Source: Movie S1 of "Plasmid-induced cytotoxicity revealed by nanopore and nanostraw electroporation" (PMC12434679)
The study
The authors deliver GFP plasmids into clonal beta cells (832/13 INS-1, rat insulinoma) through nanopore or nanostraw membranes with mild electrical pulses, and compare the cells right after delivery and 48 h later.

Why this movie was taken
It is the untreated control, with no electroporation and no plasmid, for a set of time-lapses of cells transfected on different substrates. Cells were seeded in a 24-well plate at 7300 cells per cm2, left 45 min to adhere, then imaged in the incubator by phase holographic microscopy, without any label. One panel, a tilted 3D view: relief and colour report height (colour bar -1.7 to 28.2 µm, from yellow-orange through red to white). Scale bar 0 to 200 µm. One image every 20 min for 50 h (151 frames). The stage moves between wells between acquisitions.

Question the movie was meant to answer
How do untreated cells behave on the culture surface over about two days, in attachment, shape, division, position and number?

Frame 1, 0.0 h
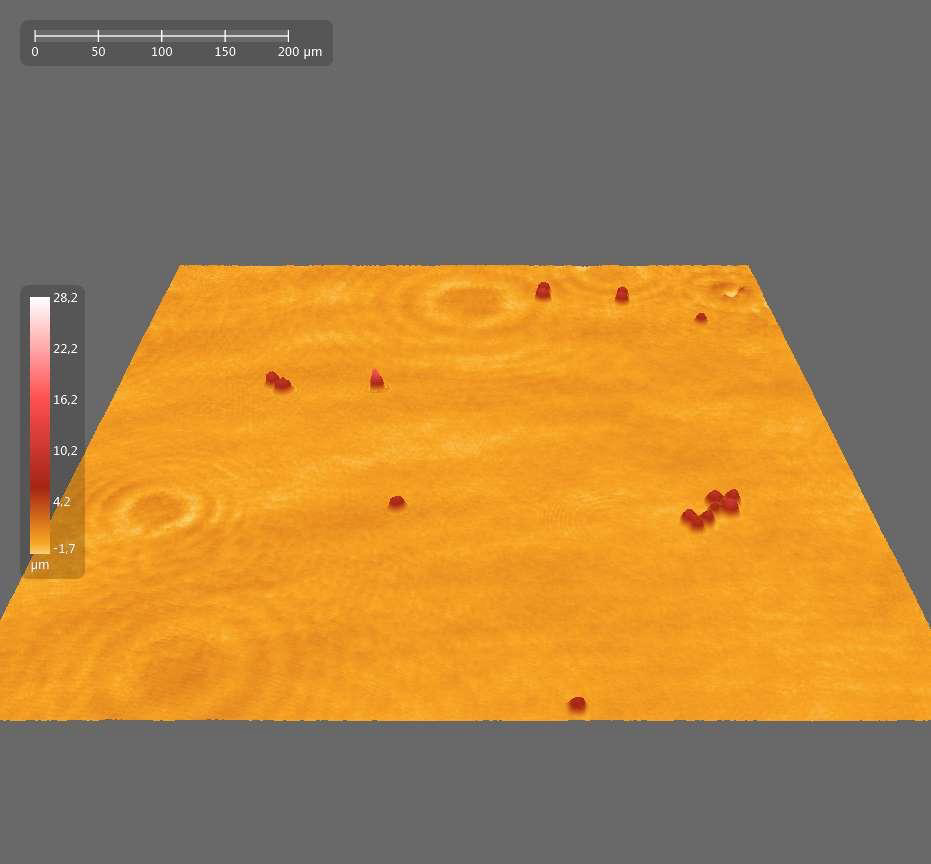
These are clonal rat insulinoma beta cells, 832/13 INS-1, a line that secretes insulin in response to glucose and grows attached to a surface. After trypsinised cells are reseeded, integrins normally bind proteins adsorbed on the plastic, actin-driven protrusions flatten the cell, and cadherins hold neighbours together, since beta cells are an islet-forming, cohesive type. INS-1 lines are known to double slowly, over a day or more, and to round up for mitosis. With no pulse and no plasmid, this control asks how far the cells spread, move, divide or die on their own over two days, the baseline for judging any harm from delivery.

About 45 minutes after seeding, the cells have settled but hardly spread. Most are compact domes about 10-15 µm across and several micrometres high, without visible lamellipodia, so adhesion is probably still weak and the cortex still holds them round. Height here is calculated from optical phase, so a dense cell can read as tall; the one sharply peaked cell may be barely attached, or its phase misread. The culture is sparse, roughly fifteen cells: several singles, one touching pair and a cluster of about six or seven. That cluster could reflect incomplete dissociation or early re-aggregation; one frame cannot tell.

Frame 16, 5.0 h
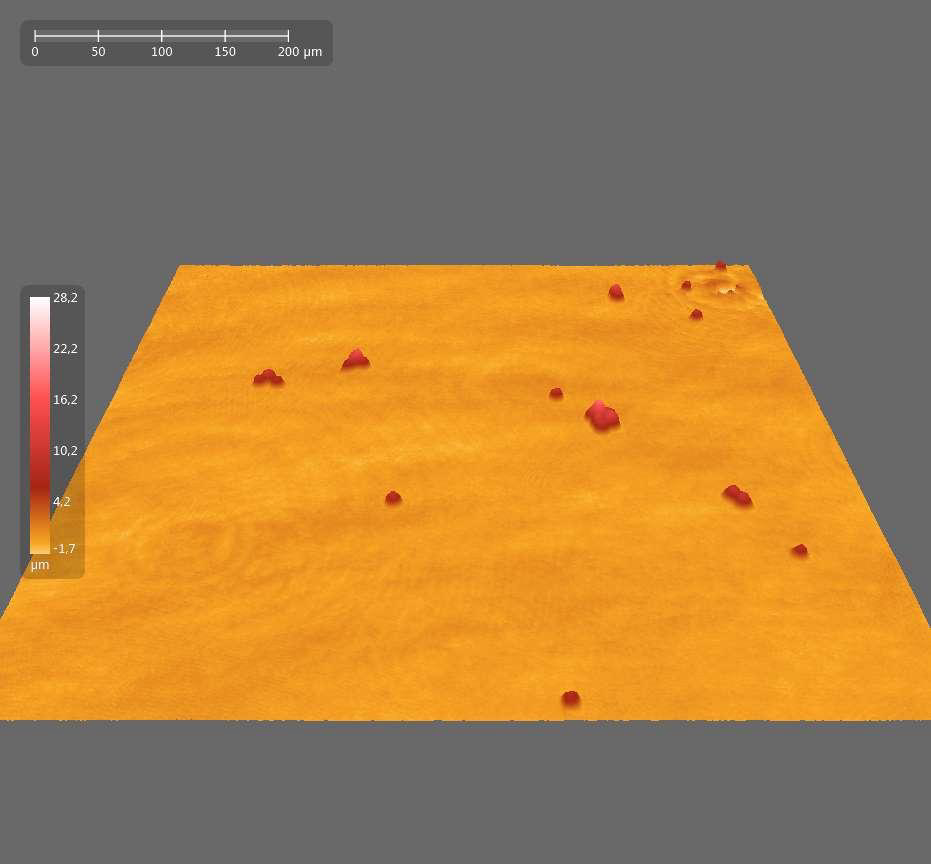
The cells are sorting into a few that hold the surface and others that still drift, collide and stick together. Three isolated cells keep their places within a few micrometres, so adhesions already anchor them, yet they remain domes with no visible spreading. The loose cluster, if it is the same one, shifts by tens of micrometres within 40 minutes, too fast for beta-cell crawling. Medium stirred by stage movement probably carries it while it is barely attached.

By 2.7 h it has become a compact, taller mound that drifts much less. Cadherin contacts and cortical tension, known to compact beta-cell aggregates, probably pull it together as cell-cell adhesion outpaces adhesion to the plastic. Two singles at the far edge become a touching pair by 0.7 h, and the original pair gains a third lobe by 5 h. A nearby single grows into a tall, broader mass between 3.7 and 5 h as loose cells reach it, so re-aggregation is clearly under way.

Other cells come and go between frames, probably floating in and out; changing numbers are therefore not evidence of division or death.

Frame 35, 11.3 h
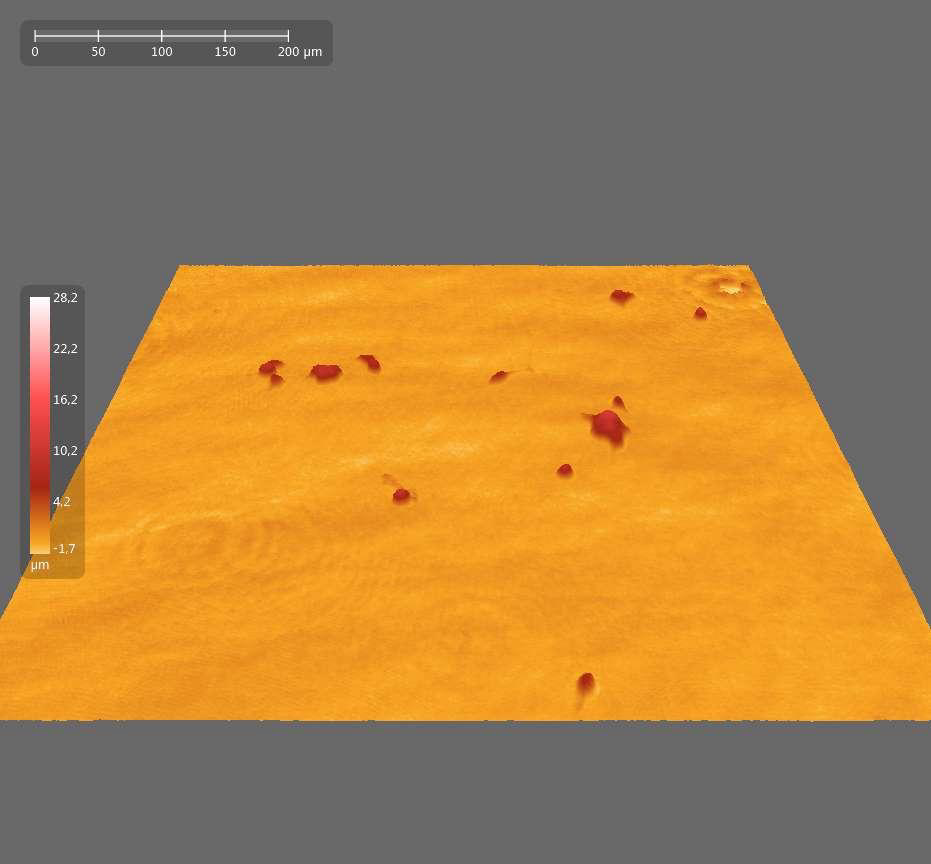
The attached cells are now gripping the plastic and starting to spread. The tall mound changes first into a smooth cap by 7-8 h, then sinks and puts out pointed extensions from about 9 h. A small cell or lobe separates on its far side by 11.3 h. Cell-substrate adhesion is probably catching up with the cohesion that had compacted the mound, as integrin adhesions mature and actin-driven protrusions pull on its edges.

One single, in place by 6 h, flattens and elongates within about an hour, and the nearest cell grows a tail after 10 h. Two other singles stay domed, so spreading is far from synchronous. The far group stretches and one curved cell separates from it, probably by crawling, with no clear mitotic rounding.

Loose cells still pass through until about 10 h, then none is evident. The faint strand beside one dome first lay free at 7 h and later swings around it, so it is probably captured debris rather than a protrusion.

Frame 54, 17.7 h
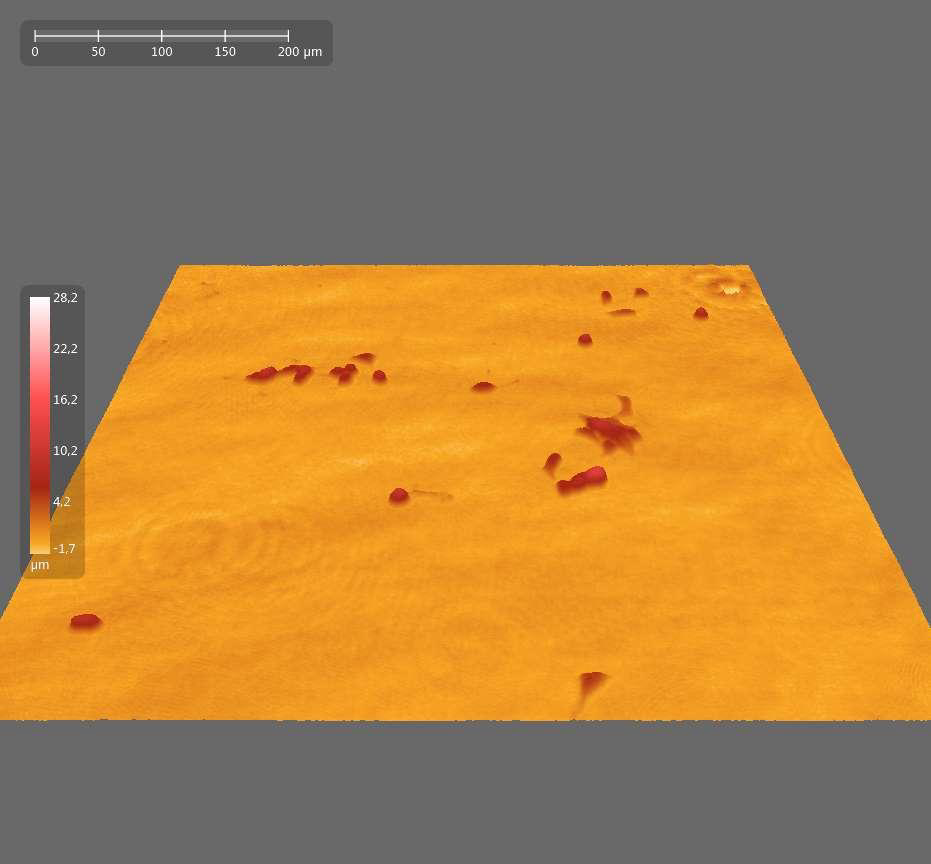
The culture is now spreading and loosening, while late arrivals are still being captured. The original mound sinks into a thin, ragged, multi-pointed patch by 14.7 h and keeps flattening, so pull on the plastic now probably outweighs the cohesion that rounded it up. The nearest single likewise goes from a tailed dome to a thin triangle between 12.3 and 13.3 h, then holds that shape.

A tall loose aggregate appears at 12.3 h and by 13.3 h sits where an anchored single had been, so that cell probably caught it. The aggregate elongates by 14.7 h, and by 17.7 h one cell has pulled off its flank. The lull in loose cells noted after 10 h was temporary: others still come and go.

The far patch opens into three cells by 14.7 h, and the distant row joins, then separates into lobes. Dispersal of touching cells is the simplest explanation; division is possible but unproven. One dome still has not spread, and its strand swings from side to side, as passive debris would.

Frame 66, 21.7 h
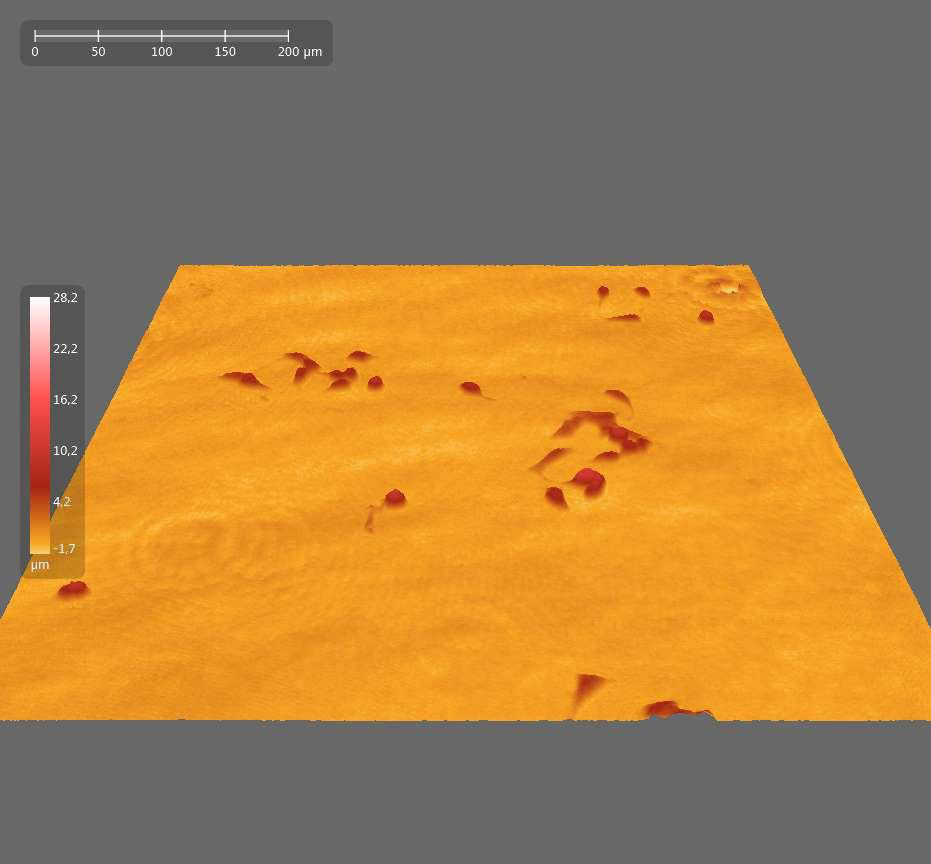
The cell groups are now dispersing into spread, partly connected cells as traction on the plastic probably outpaces cell-cell cohesion. The original patch opens between 19 and 21.7 h into a thin, gapped arc, its cells still joined at places, so contacts are loosening rather than being lost. The captured aggregate stays a tall bar until 19.7 h, becomes lobed at 20.0-20.3 h and releases one cell by 21 h; its remainder is still tall. The cell that left its flank earlier stretches into a spindle. In the far row, the end cell flattens and moves away.

One single spreads thin with a long tail from 18.3 h, holds both ends stretched at 20-20.3 h, then draws in by 21.7 h as a compact body. Its tail still trails on the same flank while the body has shifted roughly 10 µm away from it, so the cell probably releases one end and pulls itself off the other rather than reversing its polarity. A loose mass reaches the near edge at 18.3 h, lodges by 19 h and broadens, though it is cut off by the field edge.

The dome with the strand remains unspread. Brief round lumps in the patch at 18.3 h might be mitotic or captured cells; no division is clear.

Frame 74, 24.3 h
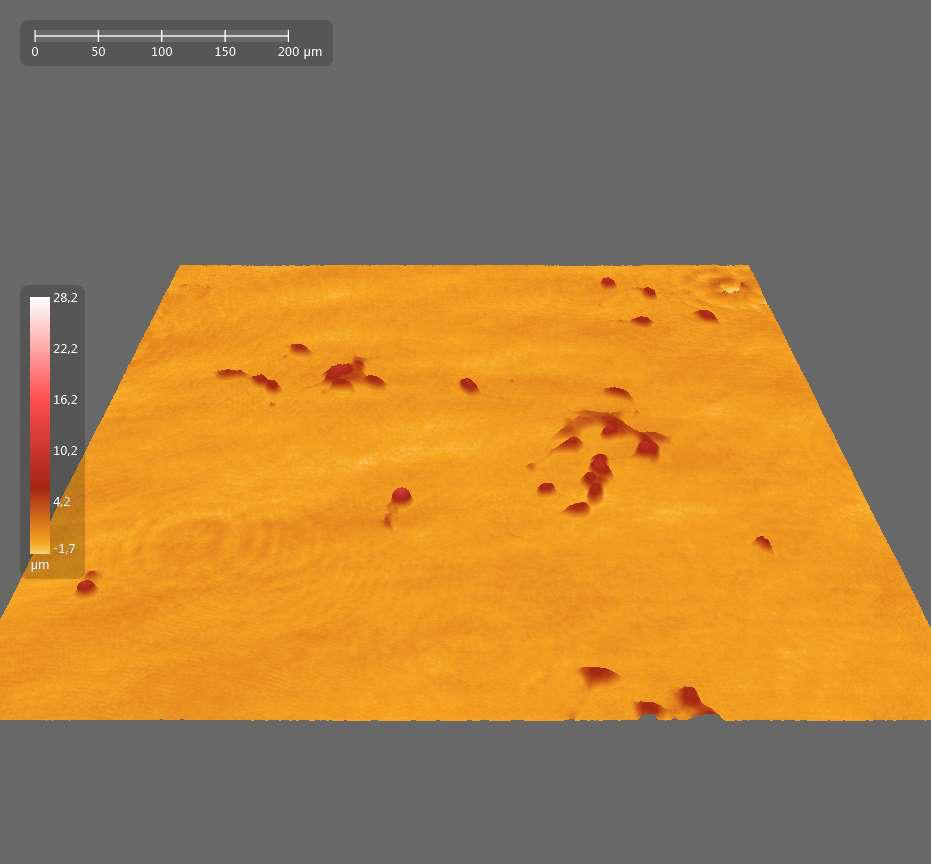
The attached cells are now crawling individually, while cohesion remakes some groups as others come apart. The near-edge triangular cell draws in its long tail from 22.7 h as its body broadens and advances the other way. The spindle cell also shifts toward its broad end, leaving a thin trailing strand. Both fit rear retraction, probably driven by actomyosin as old adhesions release.

The captured aggregate unpacks: tall until 23 h, it becomes lobed and then a lower chain of cells by 24.3 h. The cell it released elongates at 22.7 h, becomes two-lobed and forms two separate cells by 23.3 h. Division is plausible, but without clear rounding it may have been two stuck cells parting. A tall lump in the original patch at 22 h precedes two distinct bodies by 23 h, another unproven candidate.

The far group does the opposite, gathering into a compact mass from 22.7 h, so dispersal is reversible. A newcomer moves steadily inward from the field edge, perhaps crawling. The strand-bearing dome remains unspread.

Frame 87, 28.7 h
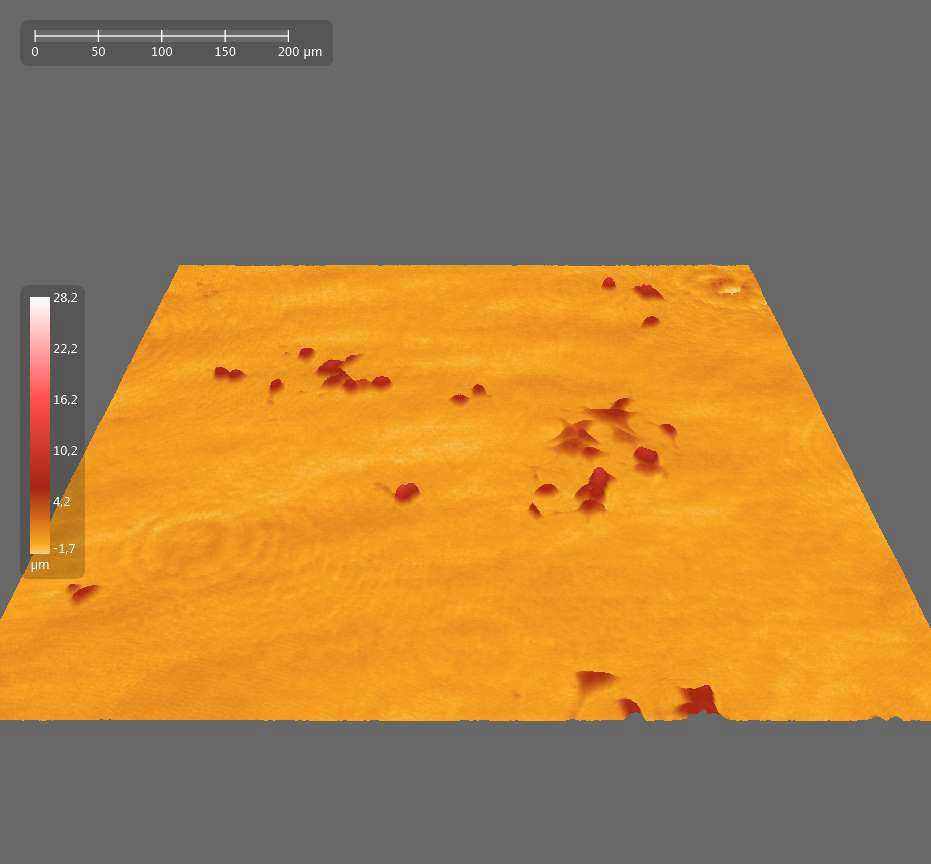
Division now shows clearly, best in the far corner. A dome that had kept its place since the start rounds up at 26.0-26.3 h and at 26.7 h is two equal bodies joined only by a thin bridge, with no neighbour touching. Mitotic rounding and cytokinesis fit well, although chromosomes cannot be seen here. The pair, loosened from its place, is drawn onto the nearest cell by 27.0 h. A second corner cell rounds at 27.3 h and is two small touching bodies at 27.7 h, but reads as one again by 28.3 h. The isolated cell between the far group and the original patch is compact at 26.7-27.0 h, elongates by 27.3 h and is two smaller bodies from 28.3 h, again with no neighbour arriving.

The strand-bearing dome is two-lobed at 25.3 h, single at 25.7-26.7 h and two-lobed again from 27.0 h, so it is dividing or already holds two cells.

The newcomer keeps moving inward at roughly 40 µm per hour, reaches the near end of the chain by 27.3 h and has passed it by 28.7 h, trailing a thin strand. Loose cells took a similar inward heading between 4 and 8 h, so slow carriage by the medium is as plausible as crawling.

The chain regathers into a taller mass while the original arc breaks into separate patches. The dome near the side edge finally flattens by 26.7 h.

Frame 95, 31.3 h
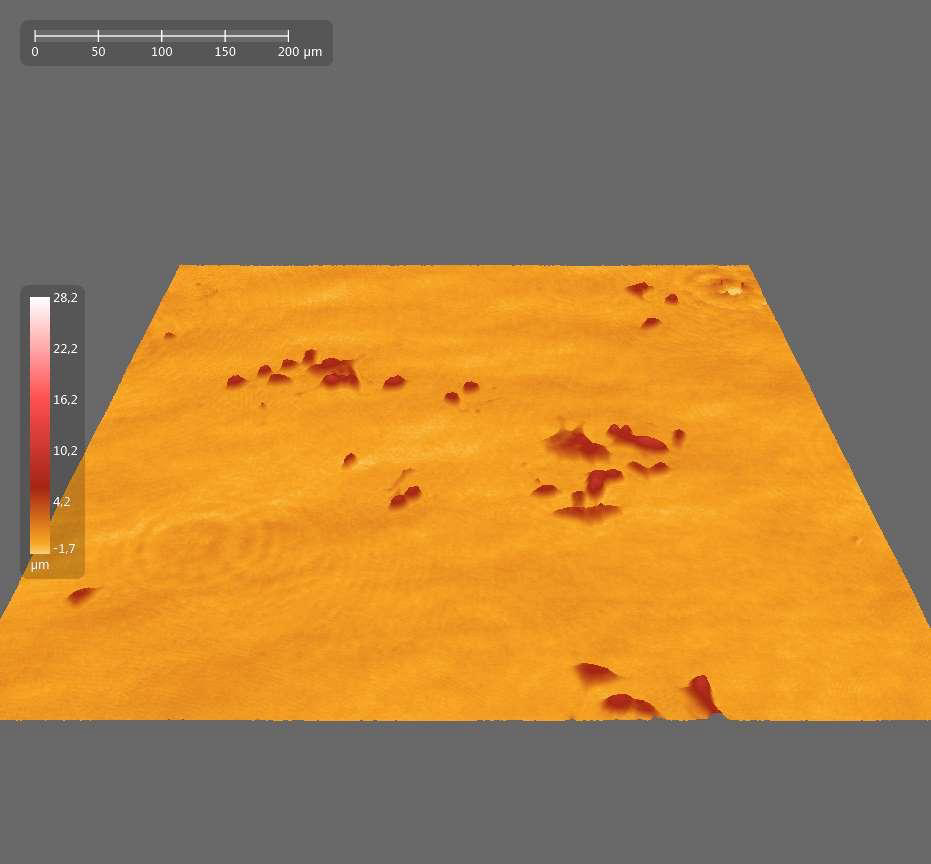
The strand-bearing dome, which never visibly spread, is settling into two bodies. Two lobes were already visible at 25.3 h and from 27.0 h; they pack into a tall, notched mass at 28.7-29 h, open again from 29.3 h and remain a pair of smaller bodies at 31.3 h. Any division here therefore came earlier, or a second cell was already stacked on the first.

In the original patch, a thin spread area gives way to a tall round cell at 29-29.7 h, which lengthens into the arc by 30 h. This resembles mitotic rounding, but joining neighbours and a possible returning cell obscure the products. A knob rises near that place at 31.0 h and has two lobes at 31.3 h, so division is possible there too.

The presumed newcomer keeps its course, touches the strand-bearing pair at about 30.3 h, then passes it by 30.7 h. It averages about 50-60 µm per hour, fast for a crawling beta cell, and contact does not hold it, so it is probably weakly attached.

A loose tall body near the chain at 29.7 h is gone by 30 h as the chain's near end swells, suggesting capture; that end then flattens out. The near-edge triangular cell draws in its tail, while the far group loosens into more separate cells.

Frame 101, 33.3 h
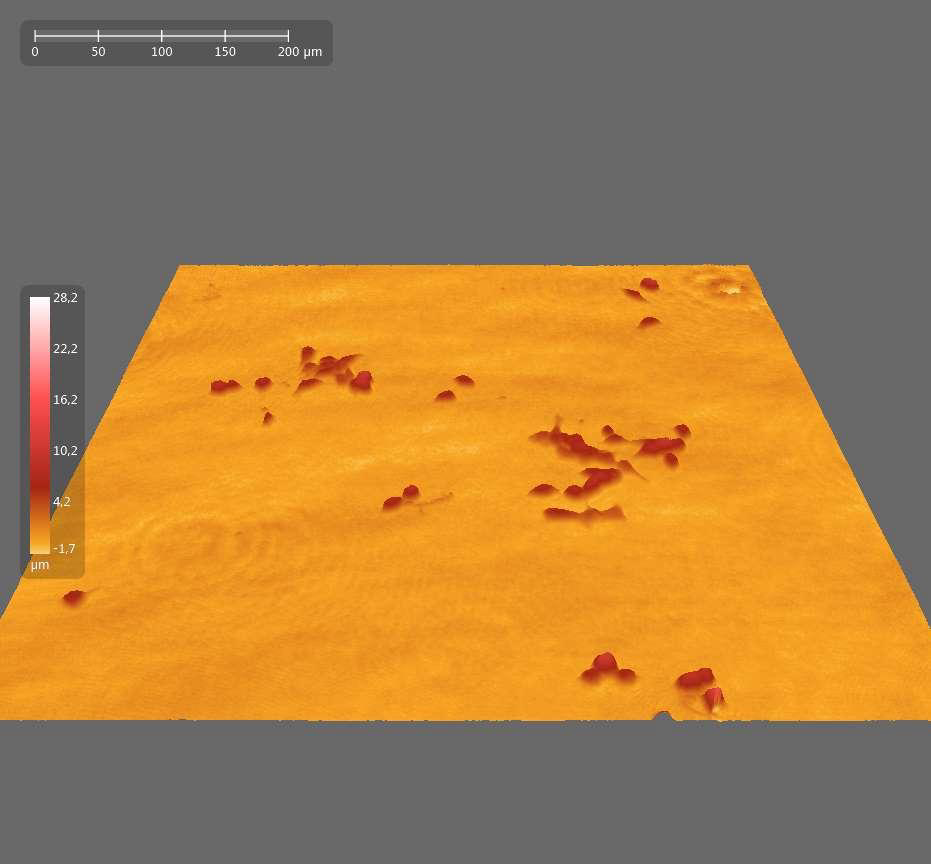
Division is probably still adding cells, but cohesion decides where they end up. The clearest candidate is the spread single beside the far group: it is a compact dome by 32.3 h, two touching bodies at 32.7 h and a separated pair by 33 h, which fits mitotic rounding and cytokinesis. By 33.3 h they seem to have been drawn against the group, forming a taller lump at its edge. The two strand-bearing bodies part for the first time at 31.7-33 h and touch again by 33.3 h, so they are separate cells held by reversible contact.

At the near edge, one of a touching pair crawls to the triangular cell and joins it by 32.3 h. The joined mass pulls into an arch, trailing a thin strand, and by 33.3 h is a tall dome between two low lobes. The tall cell may be rounding for mitosis or climbing its neighbours. The adjacent elongated cell also contracts, as a sharply peaked body, perhaps newly arrived, appears beside it.

The presumed newcomer keeps moving toward the far group, slowing after 32.7 h. In the original patch, one of two neighbours stretches into a thin spindle.

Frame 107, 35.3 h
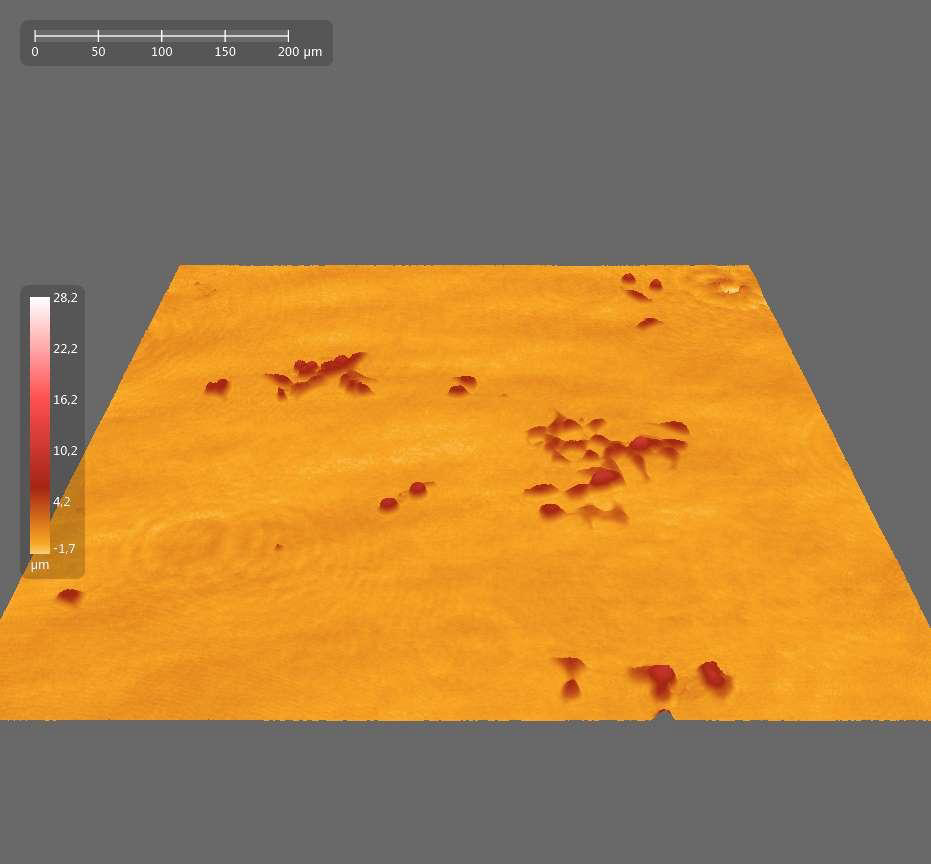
The cells keep swapping neighbours, and no new division is needed to explain what parts. In the far corner a dome broadens into two lobes by 34 h and becomes two separate bodies by 34.3 h, beside one spread cell. The two bodies that split at 26.7 h had joined one cell here, so three cells are now simply visible apart.

At the near edge, the tall dome sinks within 20 minutes. By 34.3 h the mass has split, one part joining the neighbouring group, which then opens again by 35 h. The dome was thus more likely piled-up or contracting cells than clear mitosis. The peaked body merges into that group by 33.7 h, suggesting capture.

The strand-bearing pair, touching until 34.7 h, separates again by 35.3 h, whereas the earlier isolated pair draws together. The original patch spreads into a gapped network in which many small bodies become distinct from 34.3 h, probably as traction stretches persisting contacts.

The presumed newcomer, almost stationary from 33.3 h, merges with the far group by about 35 h. Another small body crosses the open surface at about 120 µm per hour, too fast for ordinary crawling and probably drifting debris.

